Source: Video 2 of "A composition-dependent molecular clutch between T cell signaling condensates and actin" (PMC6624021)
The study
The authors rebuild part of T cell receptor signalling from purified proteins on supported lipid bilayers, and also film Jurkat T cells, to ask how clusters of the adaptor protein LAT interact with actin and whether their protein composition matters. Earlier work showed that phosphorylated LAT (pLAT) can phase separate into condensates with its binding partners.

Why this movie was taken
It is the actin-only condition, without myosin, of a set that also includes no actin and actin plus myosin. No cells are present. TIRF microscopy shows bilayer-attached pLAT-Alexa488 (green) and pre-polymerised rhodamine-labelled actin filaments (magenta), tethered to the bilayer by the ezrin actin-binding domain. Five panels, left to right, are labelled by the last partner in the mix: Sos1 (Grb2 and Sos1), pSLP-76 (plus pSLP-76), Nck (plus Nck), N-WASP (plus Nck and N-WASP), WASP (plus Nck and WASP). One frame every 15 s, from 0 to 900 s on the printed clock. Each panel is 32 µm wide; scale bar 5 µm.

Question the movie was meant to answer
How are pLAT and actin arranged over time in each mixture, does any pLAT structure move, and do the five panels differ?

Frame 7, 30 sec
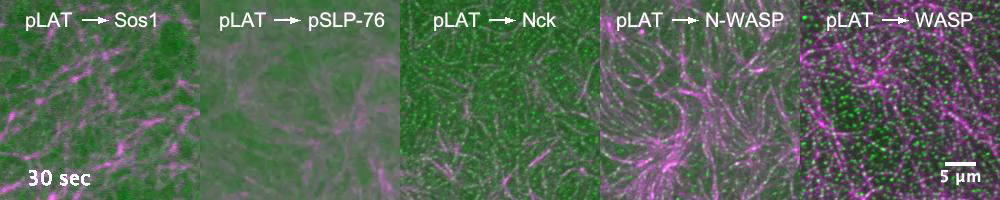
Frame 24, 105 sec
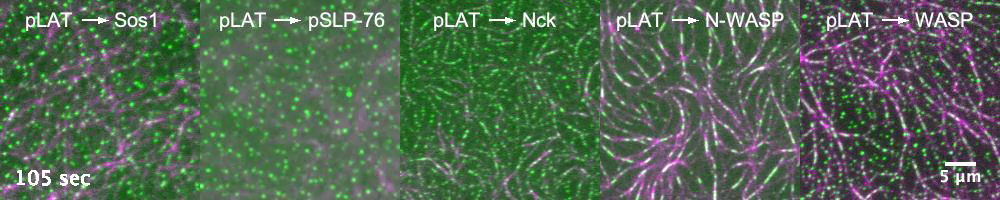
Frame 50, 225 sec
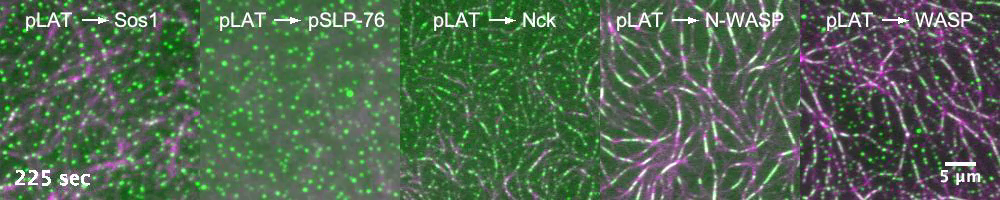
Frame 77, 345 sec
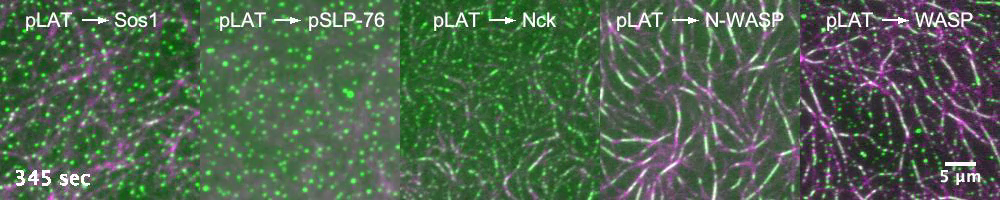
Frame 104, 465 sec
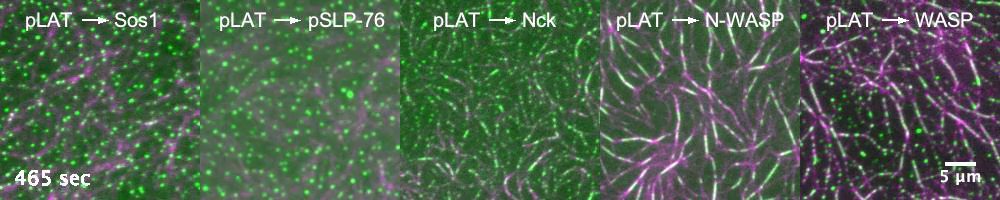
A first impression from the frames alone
Condensation turns into motor-free filament bundling: beads become streaks and neighbouring bundles merge. Seen: pLAT appears as beads along filaments at 30 s and becomes continuous streaks within about a minute. Over the next minutes fine strands between bundles disappear and fewer, thicker bundles remain, with a plateau after about 585 s. Inference: a multivalent membrane condensate that wets actin may zipper filaments by adhesion or capillarity, so a signalling cluster could reorganise cortical actin without myosin or new polymerisation. The background only asks whether pLAT moves with actin, so the reverse effect of pLAT on actin is the surprising part. Ezrin tethering or crowding could also bundle filaments.

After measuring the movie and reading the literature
Signalling droplets spread on actin; bundling is modest
In a purified system with no motor protein, droplets of T cell signalling proteins spread along ready-made actin filaments as streaks, and one pair of neighbouring strands was followed drawing together into a single brighter bundle, but the loss of strands over the whole field is small and depends on how it is measured.

The first reader saw signalling condensates change the actin they sit on. The movie supports part of that, and the test that would settle the cause is absent: nobody filmed ezrin-held actin without condensates, or dissolved the condensates afterwards.

In the single N-WASP field, pLAT appears as beads on filaments at 30 s, and the beads lengthen into streaks. Objects longer than 2 um are 1% at 30 s, 18% at 105 s and 45% at 585 s, then flat. This is firm, takes minutes rather than one minute, and the authors describe it as wetting.

The actin change is weaker. One pair of strands, among seven hand-placed transects, closes a 1.6 um gap and becomes one brighter band by about 585 s, with its summed signal kept. That is joining, not fading. The other six transects show mostly still strands. Across the field the strand count falls 18% from 75 to 585 s, but only 6% from 30 s, and not at all from 30 s once some pLAT leakage into the red channel is subtracted. A time-averaged count gives 7%. Strand contrast does rise. Coarse bundles already exist at time zero, and bleaching or detachment lowers mean actin signal from 99 to 85.

The change is not special to N-WASP. Nck and WASP lose strands to a similar or greater degree; Sos1, whose condensates do not wet actin, loses none, although leaked spots inflate its count. Other movies give mixed help. At the start of Video 4 the N-WASP network is more open and higher in contrast than Sos1, but it has no fewer strands, and WASP resembles Sos1. In Video 5, Basic and Neutral N-WASP barely differ. The paper's stills before myosin do show coarse bundles with N-WASP and with basic-tagged Grb2, and a fine mesh with Sos1.

The best explanation is that condensates with actin-binding parts adhere to filaments and gather some of them (inference). Capillary force, plain crosslinking by basic regions, settling of tethered filaments and light damage remain open; the authors themselves warn that light strengthens condensate-actin contact.

The source shows endpoints and wetting; I found no measurement of coarsening in the parts opened. The principle is known: a 2026 preprint demonstrates capillary bundling of microtubules and already lists LAT among condensates that bundle actin. What remains is a modest time-resolved case, one field per mixture and one tracked merger.

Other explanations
1. Ordinary multivalent crosslinking by basic Nck/N-WASP, the liquid state incidental (about 40%). For: surface-bound Nck-Basic or N-WASP-Basic alone recruits dense actin (Fig 3B,C). Against: streaks lengthen and coalesce. 
2. Capillary/wetting zippering (about 25%). For: wetting, slow closing of a gap, conserved signal. Against: one tracked event, no force or tension measure, no reversal test. 
3. Ezrin tether, buffer or settling of tethered filaments (about 15%). For: bundles exist at 0 s; no ezrin-only movie. Against: common to all panels, and Sos1 shows no strand loss, though its count is inflated by leakage. 
4. Photodamage (about 10%). For: the authors warn that light increases condensate-actin contact (Fig 2-supp 1A). Against: Video 4 N-WASP network is coarse at its start. 
5. Bleaching, focus or colour leakage as the whole of it (about 10%). For: the strand loss is small, baseline-dependent and vanishes from 30 s after leak subtraction. Against: the tracked merger.

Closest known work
PMC13308056 (passages opened; 2026 preprint): TPX2/BuGZ condensates bundle microtubules by capillary forces and filaments snap together; its introduction says condensate-forming proteins also bundle actin, naming VASP, Nephrin-Nck-N-WASP and the LAT signalling system. Same: wetting condensates bring filaments together without motors, and LAT is already listed as an actin bundler. Differs: microtubules, soluble condensates, measured tension. Left as new: only the time course of pre-formed, membrane-tethered actin under membrane condensates, with one tracked merger. 
PMC6624021 (source, opened passages): wetting reported, coarsening not measured. 
Not opened: PMC11009352 and PMC13039813 (abstracts; VASP droplets bundle actin), PMC9106579 (abstract; filament adhesion to membraneless organelles), PMC11648614 (abstract; N-WASP prewetting on bilayers), PMC10887402 and PMC6784323 (cited; VASP dynamic bundling, Nephrin-Nck-N-WASP clusters).

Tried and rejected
Full-resolution ridge length: pLAT leakage makes false ridges. Ridge length after 2x2 averaging falls little at low threshold (292 to 272 um) and rises at high threshold (147 to 175 um), 75 to 585 s, so total length does not show clear loss. An automatic counter found 0 merges in N-WASP, Sos1 and WASP and 0 merges with 1 split in Nck; it is no evidence of absence because no visible merger was used to validate it, but it also gives no support. Six of seven hand-placed kymographs showed no full merger. Video 3 N-WASP strand count falls 5.48 to 4.51 then returns to 5.11, with myosin present. Video 1 shape counts were cut off in the output and are unused.

